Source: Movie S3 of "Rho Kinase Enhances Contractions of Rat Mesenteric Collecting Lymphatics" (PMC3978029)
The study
The authors isolate collecting lymphatic vessels from the mesentery of male Sprague-Dawley rats, mount them on glass micropipettes, and test how blocking or adding ROCK activity affects vessel diameter and calcium inside the cells.

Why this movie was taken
It is the baseline recording, before any ROCK inhibitor is added. The vessel is held at 37°C and a luminal pressure of 2 cm H2O. It was loaded with the calcium dye fura-2 from the outer side only, to target the smooth muscle layer; the authors note that other cells may also contribute signal. The vessel is lit alternately at 340 and 380 nm. Single panel: each frame is a false-colour map of the 340/380 ratio, and a higher ratio means higher intracellular free calcium. The colour bar runs from 0.703 (magenta/blue, low) through 1.0 to 1.245 (red, high). The printed clock is in minutes, from 0.003 to 1.042, so 126 frames are about 0.5 s apart. No scale bar is shown.

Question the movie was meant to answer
How do the calcium ratio and the vessel's diameter behave over time in an untreated vessel, and are they related?

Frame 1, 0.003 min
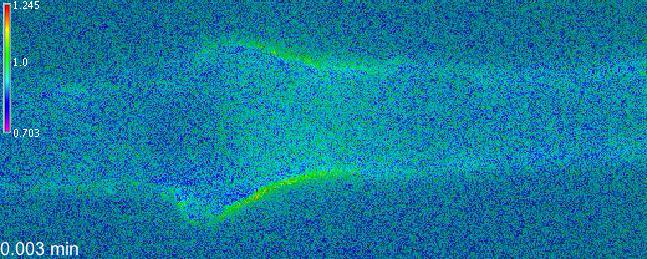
This is a collecting lymphatic, a tube that pumps its own lymph. Lymphatic muscle cells wrap an endothelial lining, and one-way valves divide the vessel into segments. In such vessels generally, pacemaker depolarisation opens voltage-gated calcium channels, and the action potential spreads between coupled muscle cells. Calcium-calmodulin then activates myosin light chain kinase, so the segment squeezes and afterwards refills. ROCK acts on the other side of this balance: by restraining myosin phosphatase it lets a given calcium level produce more force. That is why calcium and diameter must be measured together, and this untreated vessel sets the reference for their coupling.

Here the vessel bulges abruptly and then tapers into a more even tube; the bulge is probably a valve sinus, although I cannot resolve leaflets. The fura-2 ratio reaches about 1.0 or above only in thin bands along both tapering walls beside the bulge, and is near 0.9 over the rest of the vessel. A high outer rim with a lower inner border suggests that the wall moved between the 340 and 380 nm exposures, so the bands are probably motion rather than calcium. The chamber is therefore probably moving, but one frame cannot tell squeezing from filling. Endothelium may also contribute to the signal.

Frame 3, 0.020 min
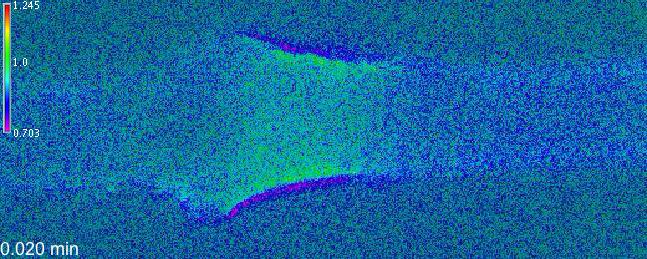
The lymphatic is probably relaxing and refilling after a contraction. Beside the bulge, both walls move outward in about a second, mostly in the later half, so the local diameter grows, while the more even tube beyond changes little. There the ratio falls over most of the visible wall, as expected if muscle cells are pumping calcium out and into stores, letting myosin phosphatase undo the activation that held the wall in. The wall next to the bulge does not fall in step: its face stays higher, perhaps through regional differences or because the wall is stretching thinner between the two exposures.

The very low outer rims paired with higher inner ones should not be read as calcium: the wall probably moved between the 340 and 380 nm exposures, so the two images no longer overlap. The opposite rim pattern at the start suggests inward motion then, and the chamber does narrow slightly further before it widens, so the vessel was just finishing its squeeze.

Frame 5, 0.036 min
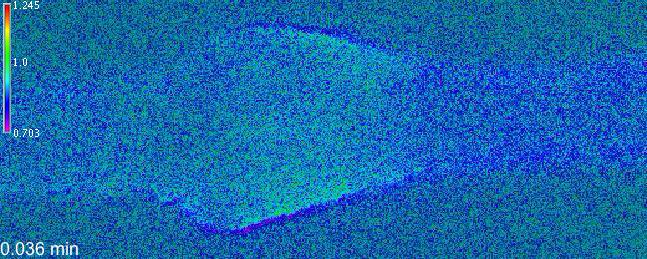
The lymphatic keeps relaxing, and the face of the chamber beside the bulge now drops in ratio as its neighbour, the even tube, had already done. Part of this drop may be falling calcium, but I would not read all of it that way. The tube's ratio falls very little over the same second, and the chamber's larger drop comes as its outward movement slows. A wall that stretches thinner between the two exposures gives a falsely high ratio, and that error fades as the wall slows.

The same stretch widens as its ratio drops: both walls move outward and the taper rounds into a fuller chamber, the inverse relation expected if falling calcium lets myosin phosphatase outpace the kinase. With cross-bridges releasing, luminal pressure probably does the stretching. Outward movement is slower in the second half, and the paired rims fade with it, supporting their reading as motion. This suggests the segment is approaching its relaxed diameter. The even tube beyond, already low in ratio, barely widens, so it probably relaxed earlier or contracts less.

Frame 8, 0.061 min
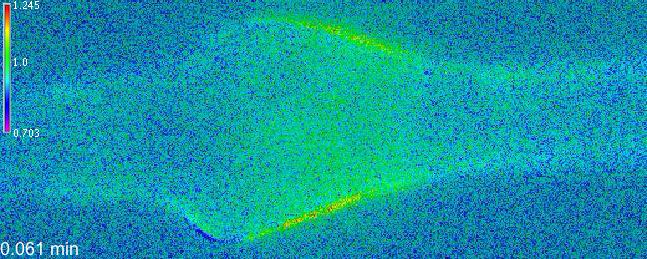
The lymphatic muscle fires again. After about a second of slowing expansion, during which the ratio settles to its lowest level so far, calcium rises within one sampling step (about 0.5 s) in the bulge and in the tube on both sides, while the surrounding bath changes little. Probably a pacemaker depolarisation opened voltage-gated calcium channels and the action potential passed through coupled cells too fast for this frame rate to show a wavefront; store release may add to it.

The chamber is still near its widest, so calcium leads shortening, as expected if calmodulin, myosin light chain kinase and cross-bridges need time to develop force. The face's rise is probably real, but the highest rims, on the walls tapering into the tube, are partly motion: the low rim on the bulge's opposite slope suggests the wall is being tugged lengthwise as contraction starts. The even tube also rises, though less, so its earlier low ratio was a resting state rather than inactivity.

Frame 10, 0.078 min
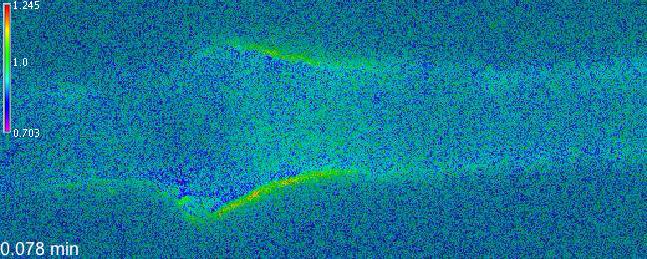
The lymphatic muscle now turns its calcium rise into a squeeze. The chamber's walls move inward throughout this second, faster in the second half near the bulge and more evenly along the taper. The taper loses well over a third of its width, becoming nearly as narrow as the tube beyond, which narrows only slightly. The lower shoulder of the bulge survives as a small pouch dragged along the vessel, as expected if a valve sinus has less muscle of its own.

Calcium leads: the chamber's face was highest before most of the shortening, and its ratio falls as the wall keeps closing, although a thickening wall may exaggerate that fall. Phosphorylated myosin probably keeps cycling after calcium declines, and that lag is where ROCK's brake on phosphatase could matter. The tube's ratio peaks one sampling step (about 0.5 s) after the chamber's, then falls. It had already risen more than halfway by the earlier frame, so the true lag is shorter than a step. The bath rises far less, so this peak is mostly the tube's own.

High outer rims beside low inner ones mainly record inward motion, so their brightness is not a calcium peak.

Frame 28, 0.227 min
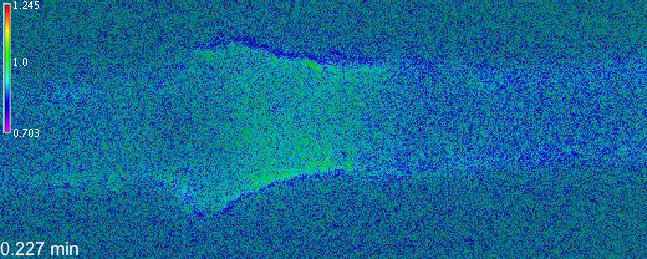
The lymphatic is pumping rhythmically, and is now just turning from squeeze to refill. Firing recurs about every 4.1 s, roughly 15 contractions per minute, as expected of a pacemaker that recovers and fires again under steady pressure. The beat is stereotyped: calcium is lowest when the chamber is widest, rises along chamber and tube while the wall is still near full width, and is already falling as the chamber loses about 40% of its diameter. Narrowing takes about 1 to 1.5 s, and rewidening is slower, about 2 to 2.5 s, probably because pressure stretches the wall only as fast as cross-bridges detach. Calcium and diameter are therefore linked but out of phase, probably because myosin phosphorylation and cross-bridge detachment lag calcium.

The chamber's face stays above the tube's ratio both when narrowest and when full, by a similar amount, so this looks more like a standing offset than a slower recovery. Higher resting calcium, or uneven dye or background, could produce it. The low outer rim again marks outward motion. Nothing suggests the pump is fading.

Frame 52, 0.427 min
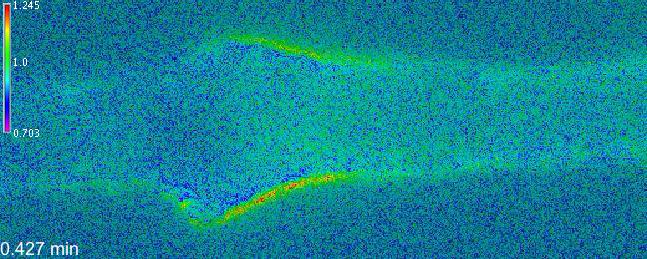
The lymphatic keeps its pumping state through nearly three more beats and is now mid-squeeze, with calcium already falling. Matching phases recur every 4.0 to 4.5 s, about 14 beats per minute. The chamber reaches much the same widest and narrowest shapes, and the ratio returns to a similar low before each firing. Calcium entry and clearance therefore seem balanced over each beat, with no visible build-up or drift in tone.

Refilling again takes 2 to 2.5 s, longer than the squeeze, and its outward movement slows as the chamber fills. Probably pressure stretches the wall only as fast as myosin is dephosphorylated and cross-bridges detach. Firing follows with little pause.

Calcium again rises over the chamber's face near full width. The frames that catch firing part-way show the chamber further along its rise than the tube, but the tube's high comes in the next frame at most, and in some beats the two peak in the same frame. The lag is therefore a fraction of the half-second step. Cells may differ in rise time, or activation may spread outward from the chamber; this sampling cannot separate them. The tube again narrows only slightly, so similar calcium swings produce unequal shortening, perhaps because its muscle differs. The bright rims again mark inward motion.

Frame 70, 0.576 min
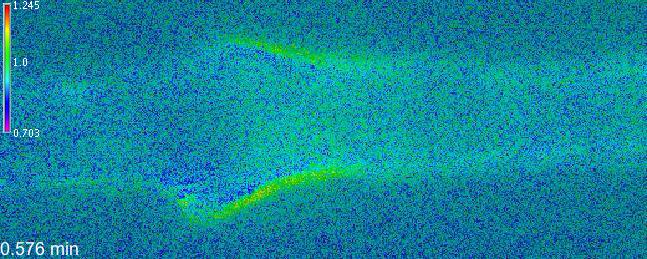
The lymphatic holds its pumping state through two more beats, about 4.4 s apart (13 to 14 per minute), and is again near the end of a squeeze. The chamber returns to the same widest and narrowest shapes, with no visible drift in resting calcium, tone or beat strength.

Calcium fires at full width. The muscle shortens only modestly in the next half second and fastest in the half second after that, so force development clearly trails calcium. Refilling is slower at both ends: the wall barely moves outward at first, moves fastest midway, then slows. Lingering cross-bridges probably hold the narrowed wall initially, and its small radius gives pressure little tension to stretch it with.

The chamber's higher face stops sharply where the nearly still tube begins. Its excess over the tube grows while the wall moves outward fastest and shrinks during narrowing, as expected if a wall thinning or thickening between the two exposures biases the ratio. The tube is the safer gauge: its ratio falls during the squeeze, before the chamber rewidens.

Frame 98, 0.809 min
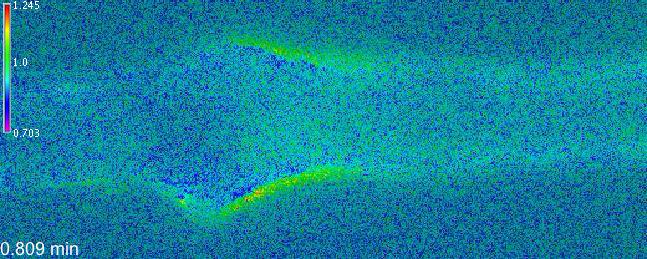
The lymphatic keeps its pumping state through about three more beats and is again late in a squeeze, with calcium falling. The chamber returns to similar widest and narrowest shapes, and the ratio still settles low before firing at full width, so calcium handling and force remain matched. Beats now come roughly every 4.6 s (about 13 per minute), slightly longer than early on. Near the limit of half-second sampling, this could be a slightly slower pacemaker or ordinary variability.

The chamber's face exceeds the tube's ratio at the turnaround, when the rims show little motion, but by no more than it does at full width before firing. Relative to their own resting levels, chamber and tube have therefore recovered about equally by then, and the difference is a standing offset rather than late clearance. Wall thinning enlarges it during fast refilling. Higher resting calcium in the chamber, or uneven dye or background, could produce the offset. At firing the face is again higher, and the tube reaches its high by the next frame; part of that gap is the offset and part a lag shorter than the sampling step.

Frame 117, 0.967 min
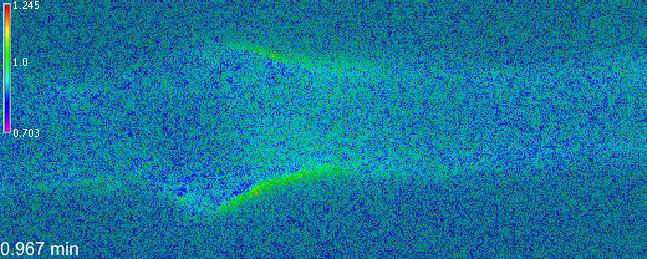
The lymphatic keeps pumping through two more beats, about 4.5 to 4.8 s apart (about 13 per minute), and is again late in a squeeze. The chamber's fullest and narrowest shapes recur and firing remains strong, so the slightly lower ratio now probably reflects a later point in the beat, not weakening calcium signals.

This cycle shows why one diameter does not map to one calcium level. At similar intermediate chamber widths, the neighbouring tube's ratio is high during the squeeze but low during refilling. Calcium and diameter therefore trace a loop, probably because myosin dephosphorylation and cross-bridge detachment lag calcium.

The chamber's face stays above the tube even near full width, when its walls barely move, which fits a standing offset from higher resting calcium or uneven dye or background. At these firings chamber and tube are both already high in the first bright frame, so any lag between them is shorter than half a second; the frame simply caught firing later in its rise.

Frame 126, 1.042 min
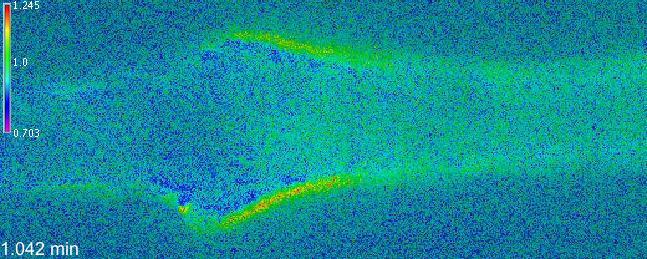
The lymphatic completes another refill and fires again, so the recording ends midway through a squeeze. The chamber regains most of its width over about 2 s, fastest in the first half of that, then creeps to full width. The tube's ratio has already dropped while the chamber is still narrow and stays low throughout refilling, as expected if calcium clears before myosin is dephosphorylated and cross-bridges let go. Within one sampling step of that quiet low, the ratio is high along chamber and tube near full width, and only afterwards do the chamber walls draw in, covering about half of their usual excursion by the last frame.

Next to the bulge, the chamber's face now falls below the tube's ratio as the wall closes, reversing its order during refilling. A standing offset alone cannot explain that: wall thickening and thinning between exposures probably lowers the ratio during narrowing and raises it during refilling.

Over the minute, this untreated vessel repeatedly links calcium to diameter: calcium leads, narrowing follows, with no sign of failing.

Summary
The collecting lymphatic pumps by repeated calcium firing in its muscle. Probably, pacemaker depolarisation admits calcium, myosin phosphorylation builds force, and the wall narrows. As calcium clears, myosin phosphatase and cross-bridge detachment let luminal pressure refill the segment. ROCK would act on the phosphatase step, but this baseline cannot show its contribution.

The recording opens late in a squeeze (0.003 min), then the vessel relaxes and refills until about 0.05 min. Calcium rises along chamber and tube at 0.061 min, while the chamber beside the bulge is near full width. The chamber then loses about 40% of its width by about 0.086 min. There are 14 firings in 1.04 min, roughly 13 per minute. Intervals lengthen from about 4.2 s early to about 4.7 s late. Refilling takes 2 to 2.5 s, longer than narrowing (1 to 1.5 s). At 0.227 min the chamber is turning to refill, at 0.809 min late in a squeeze, and at 1.042 min midway through another. Beats stay strong, without obvious calcium build-up.

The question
The movie answers this partly: the link is clear in rhythm and order, but not in amount. Ratio and diameter cycle together, once per beat. Calcium rises near full width (0.061 min). The chamber is half narrowed roughly 0.8 s after calcium's half-rise, and the tube's ratio is already low while the chamber is still narrow (0.227 min). The relation is therefore broadly inverse but phase-shifted: one diameter does not map to one calcium level. Every beat repeats this order.

The limits are half-second sampling, an uncalibrated ratio, and no scale bar. Wall motion between exposures creates false rims (0.809, 1.042 min), and the bath brightens slightly at firing. The timing fits calcium driving contraction, but cannot prove it. In the companion recording after the ROCK inhibitor H1152, some later firings still raise the ratio, less than here, with no visible narrowing and no rims. So a calcium rise alone does not guarantee a squeeze.

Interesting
1. The pacemaker slows by about 10–15%, and the wall may fill 1 or 2% further before late firings. Longer intervals may allow more filling, or this could be random drift or sampling. I am fairly sure of the slowing, unsure of the filling link. Longer recordings with pressure steps, diameter tracking and membrane-potential recording would test it.

2. The chamber shortens strongly while the neighbouring tube narrows by only about 5%, despite similar calcium swings. The tube may have less or differently arranged muscle, lower calcium sensitivity, or a stiffer wall. The unequal movement is clear, its cause is not. Muscle-actin staining, regional phospho-myosin measurements and passive pressure-diameter curves would separate these.

3. The chamber's face exceeds the tube's ratio by about 0.025 whenever the wall is nearly still, by more during fast refilling, and by little or nothing during narrowing (1.042 min). Changing wall thickness between exposures probably explains the swings, so I see no need for slower calcium clearance within a beat. The standing part may be real: in the H1152 recording it shrinks to a few thousandths over about 20 s without beats, which a fixed dye or background offset would not do. The chamber may therefore hold raised calcium while it beats, although the drug itself could lower it. Simultaneous dual-wavelength imaging and a drug-free pause in beating would test this.

